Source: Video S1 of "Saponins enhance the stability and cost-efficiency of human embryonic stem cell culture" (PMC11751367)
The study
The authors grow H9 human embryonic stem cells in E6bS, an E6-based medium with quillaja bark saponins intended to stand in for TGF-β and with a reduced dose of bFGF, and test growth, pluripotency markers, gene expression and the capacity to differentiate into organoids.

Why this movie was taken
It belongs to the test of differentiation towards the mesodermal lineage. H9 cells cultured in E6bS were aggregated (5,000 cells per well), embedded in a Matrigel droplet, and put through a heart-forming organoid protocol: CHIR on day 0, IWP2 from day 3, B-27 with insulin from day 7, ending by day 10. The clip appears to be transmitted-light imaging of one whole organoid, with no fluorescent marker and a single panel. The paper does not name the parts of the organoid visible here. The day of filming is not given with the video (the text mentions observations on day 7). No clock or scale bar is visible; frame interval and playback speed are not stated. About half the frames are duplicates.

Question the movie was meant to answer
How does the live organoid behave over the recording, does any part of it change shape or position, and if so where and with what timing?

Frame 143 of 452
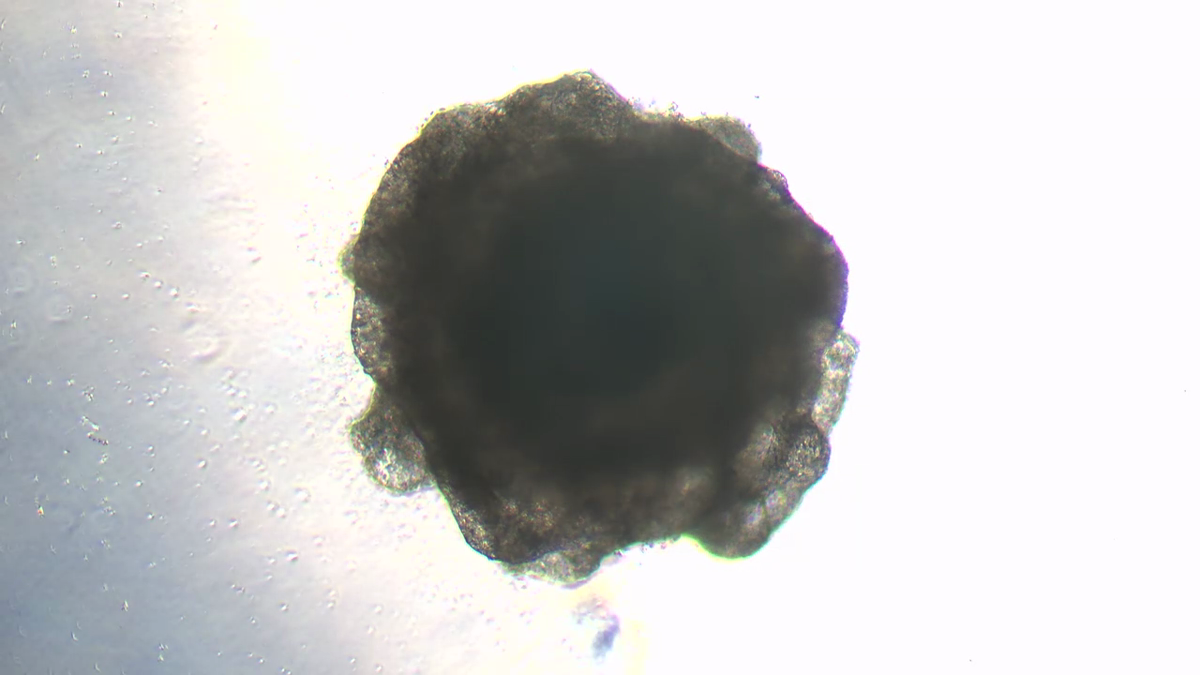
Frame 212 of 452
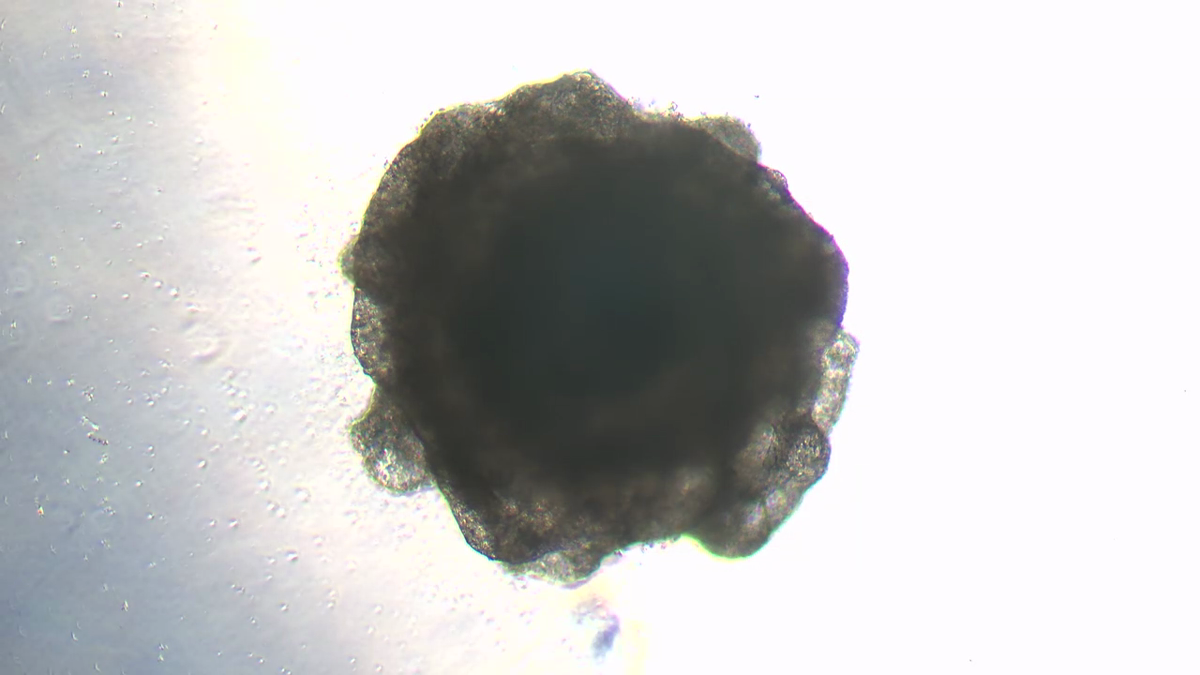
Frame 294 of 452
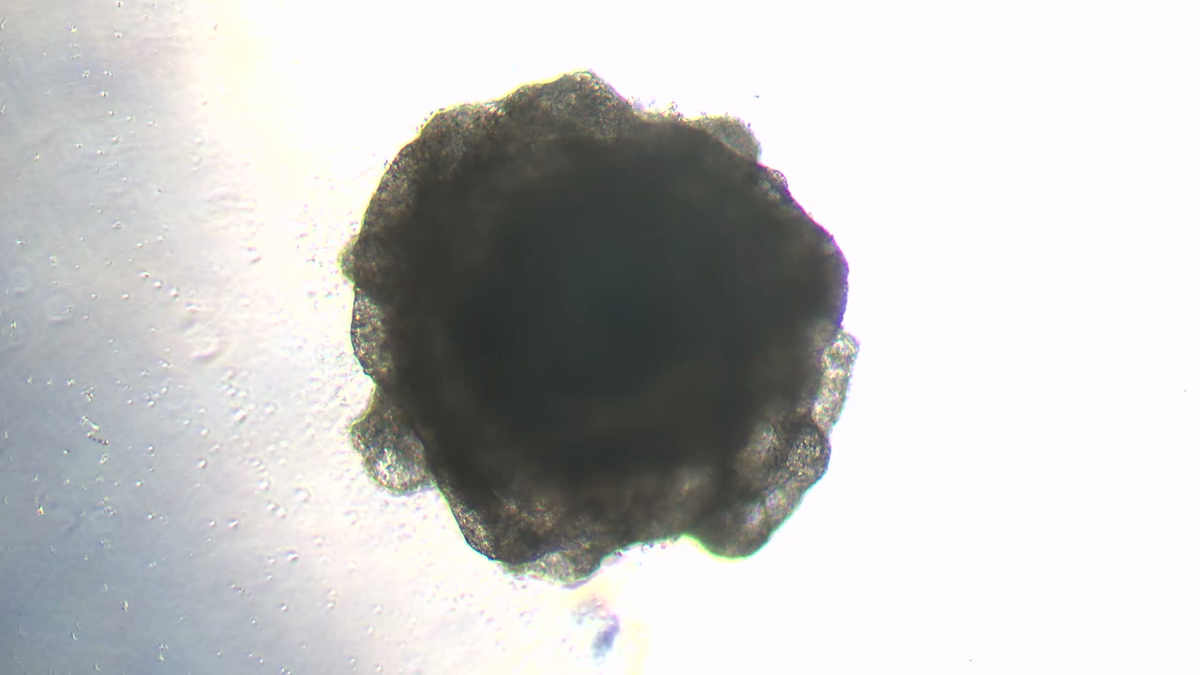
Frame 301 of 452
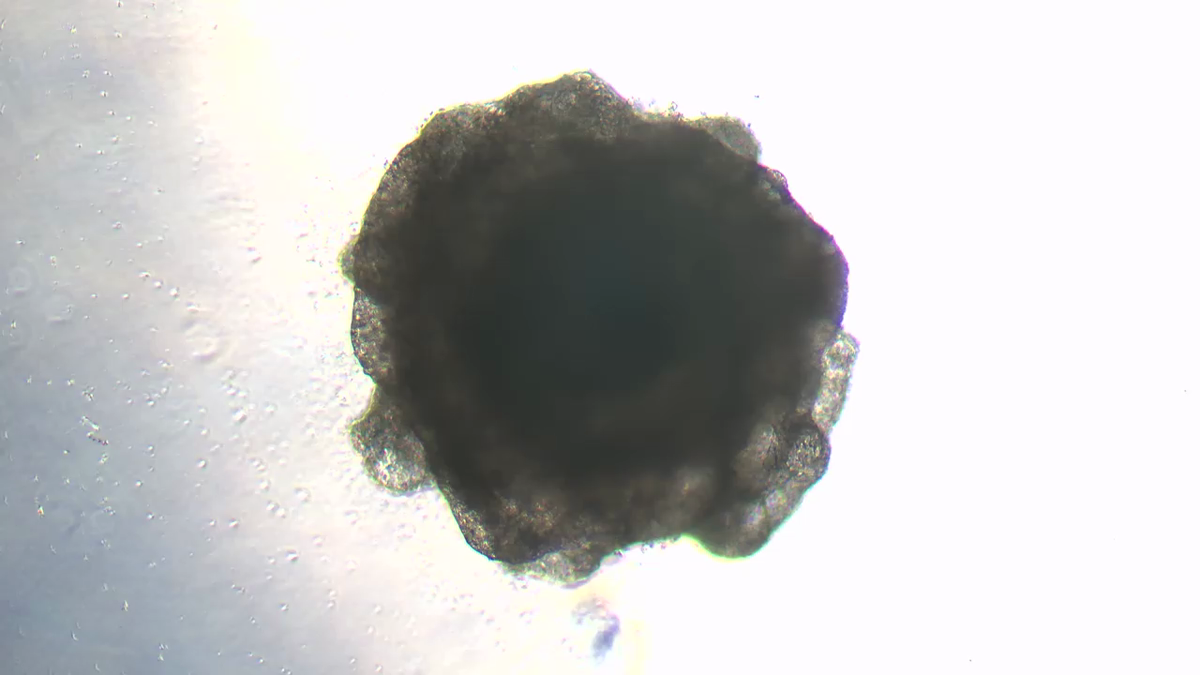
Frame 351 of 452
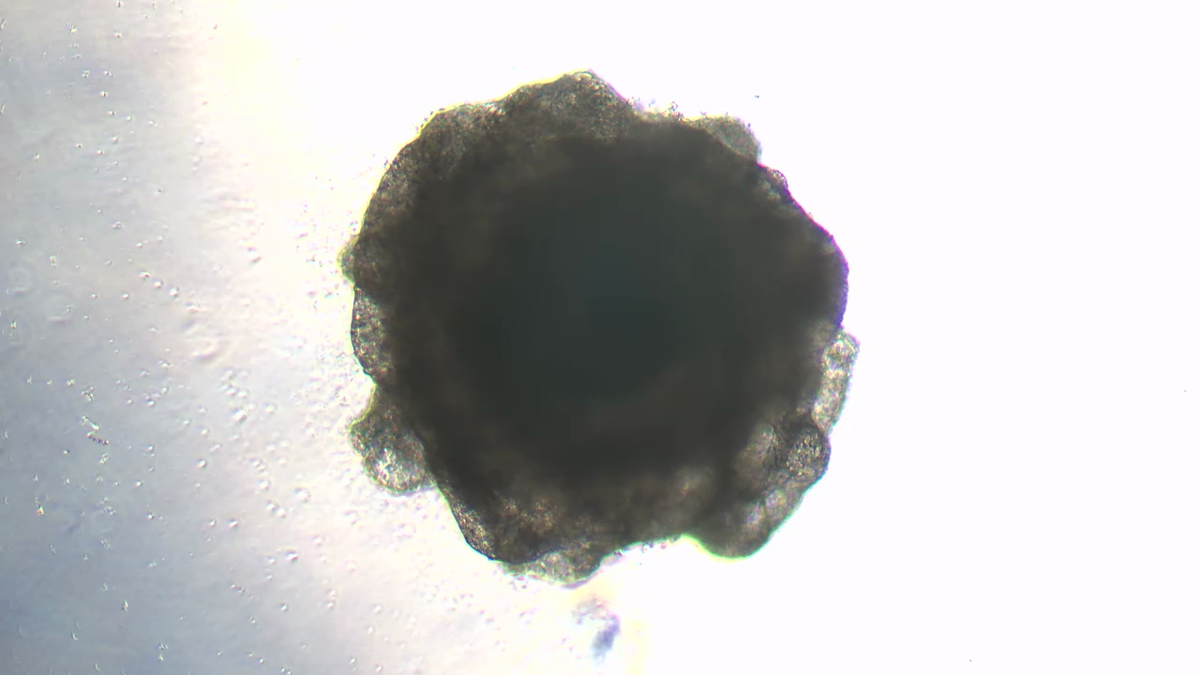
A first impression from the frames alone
One early beat has a different spatial form: larger and briefer on the left, weaker at the top, normal on the right. The upstroke near frame 179 comes about 36 frames after the previous one, against 42 to 47 for the others, and its trace in the kymograph is narrower and sharper. The notes measured a left stroke about a quarter larger and shorter, a top stroke a little over half of normal, and an unchanged right stroke. A simple rate change would be expected to scale regions together. Regional redistribution suggests another activation site or partial failure to recruit incompletely recovered tissue at the top; a weaker top could also unload the left and let it swing further (inference). It is a single event.

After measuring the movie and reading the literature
One early heartbeat pulled the two sides apart
In a beating human heart-forming organoid, one of eleven filmed beats came early and started on the left side alone, with the upper right joining late instead of almost together, so the left swung further and more briefly and the top moved less; the next beat was back to normal.

The organoid beats eleven times. Ten beats are nearly copies of each other; the fifth, near frame 179, is not. This is one event of eleven in one organoid, with no second movie and no electrical or calcium signal, so its cause is untested.

The beat comes 36 frames after its predecessor; other intervals are 41.7-46.5, and the next (42.1) contains no pause. The upper left moves 1.35 px against 0.85-0.99 in the ten others, the left 1.53 against 1.27-1.45, the top and upper right 0.58 against 0.80-1.02, and the right is within its usual range. The left stroke is also briefer. The first reader's pattern is confirmed.

The order of movement explains more than the amplitudes. In ten of ten other beats the upper-right rim begins to shorten almost together with the left. In beat 5 that early shortening is missing: parts of the upper right are first stretched, then shorten late. The top starts leftward, where in every other beat it starts rightward. Meanwhile the upper left shortens no more than usual (about 1.0% at 125°) although it travels further. That fits a tug-of-war in which one team pulls late: the left swings further against slack tissue, then is pulled back.

Lost frames were the obvious worry. A shape comparison that ignores time puts beat 5 at 1.93 px from other beats, which themselves reach at most 0.59. Deleting frames from normal beats gives at most 0.44, with blends 1.11. A frame is probably missing at 181-182, but beat 11 has a similar large step and keeps normal form. So the changed form is secure. The short interval and exact left width are less so, because lost quiet frames before the beat cannot be excluded.

The best explanation is a premature beat with a changed activation sequence. Whether it began at a new left-sided site, or at the usual site with delayed spread to the top and right, cannot be told. The strain test showed no clear new leading site, and I withdraw the lower-left origin suggested by displacement alone.

The paper says only that the cells beat. Nearest known are mouse cell sheets whose leading site switches between beats, though there with longer rather than shorter intervals, human 2D cultures, and the parent protocol's circular and focal patterns. It is a new case of a known kind and says nothing about the medium.

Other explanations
1. Usual starting site, delayed or blocked conduction through incompletely recovered top/right tissue: 0.35-0.4. For: early beat; left-side shortening starts in the usual segments; top moves less and for longer; right arrives late. Against: the upper-left 120° patch, which half-rises 0.8 frame before the left in other beats, is 0.9 frame after it here, though displacement there is partly passive. Not separable from a new site with this movie.

2. Re-entry or another circulating path on the rim: 0.08. For: these organoids often show circular calcium patterns. Against: one beat, then an ordinary interval.

3. Lost, blended or spliced frames explain everything: 0.03. Against: shape distance 1.93 vs at most 0.44 for drops and 1.11 for drops plus blends; beat 11 has a similar large step and normal form. Lost frames may still shorten the interval or the left width.

4. Knock, drift or focus change: 0.02. Against: gel near baseline afterwards, region-specific motion, normal anatomy of the beat.

5. Uniform restitution (weaker everywhere): under 0.03. Against: left larger, right unchanged; gain rescaling leaves 1.90 or more.

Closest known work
Nearest: PMC9541716 (opened): mouse cardiomyocyte monolayers on electrode arrays; the site of origin often switches abruptly between beats. Same: spontaneous beat-to-beat change of activation pattern. Different: mouse, 2D, electrical; there larger changes went with longer intervals, here the changed beat was early. That relation speaks mildly against equating the two.

PMC8192303 (opened, passages): source of the protocol; organoids begin beating on days 7-10, typically with a circular pattern, some from a distinct initiation point. Same organoid type; the passages read describe differences between organoids, not between beats of one.

PMC9135279 (opened, passages): software for human ES/iPS cardiomyocyte arrays that detects pacemaker translocations over 500 µm; the switching phenomenon in human 2D cultures.

PMC11838751 (opened, passages): 3D activation maps of cardiac organoids; the right test, no premature beat in the passages read.

PMC10716988 (abstract opening only): early shortening then rebound stretch of early-activated ventricular wall, a mechanical parallel.

Left as new: one event of this kind in one human heart-forming organoid, read from label-free motion.

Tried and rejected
Lead shift from upper left to lower left: suggested by displacement, not supported by rim strain and not by first motion, where 180-210° is already among the earliest patches in most normal beats. Duplicate cadence: only frames 2 and 302. Frame loss or blending as the whole cause: rejected. Uniform gain: rejected. Mixture of normal beat shapes: residual 1.48 vs 0.26-0.43. Relaxation slope as a clock for lost quiet frames: inconclusive. First peak finder failed (nothing used). Ten searches found no paper reporting the same event in an organoid.

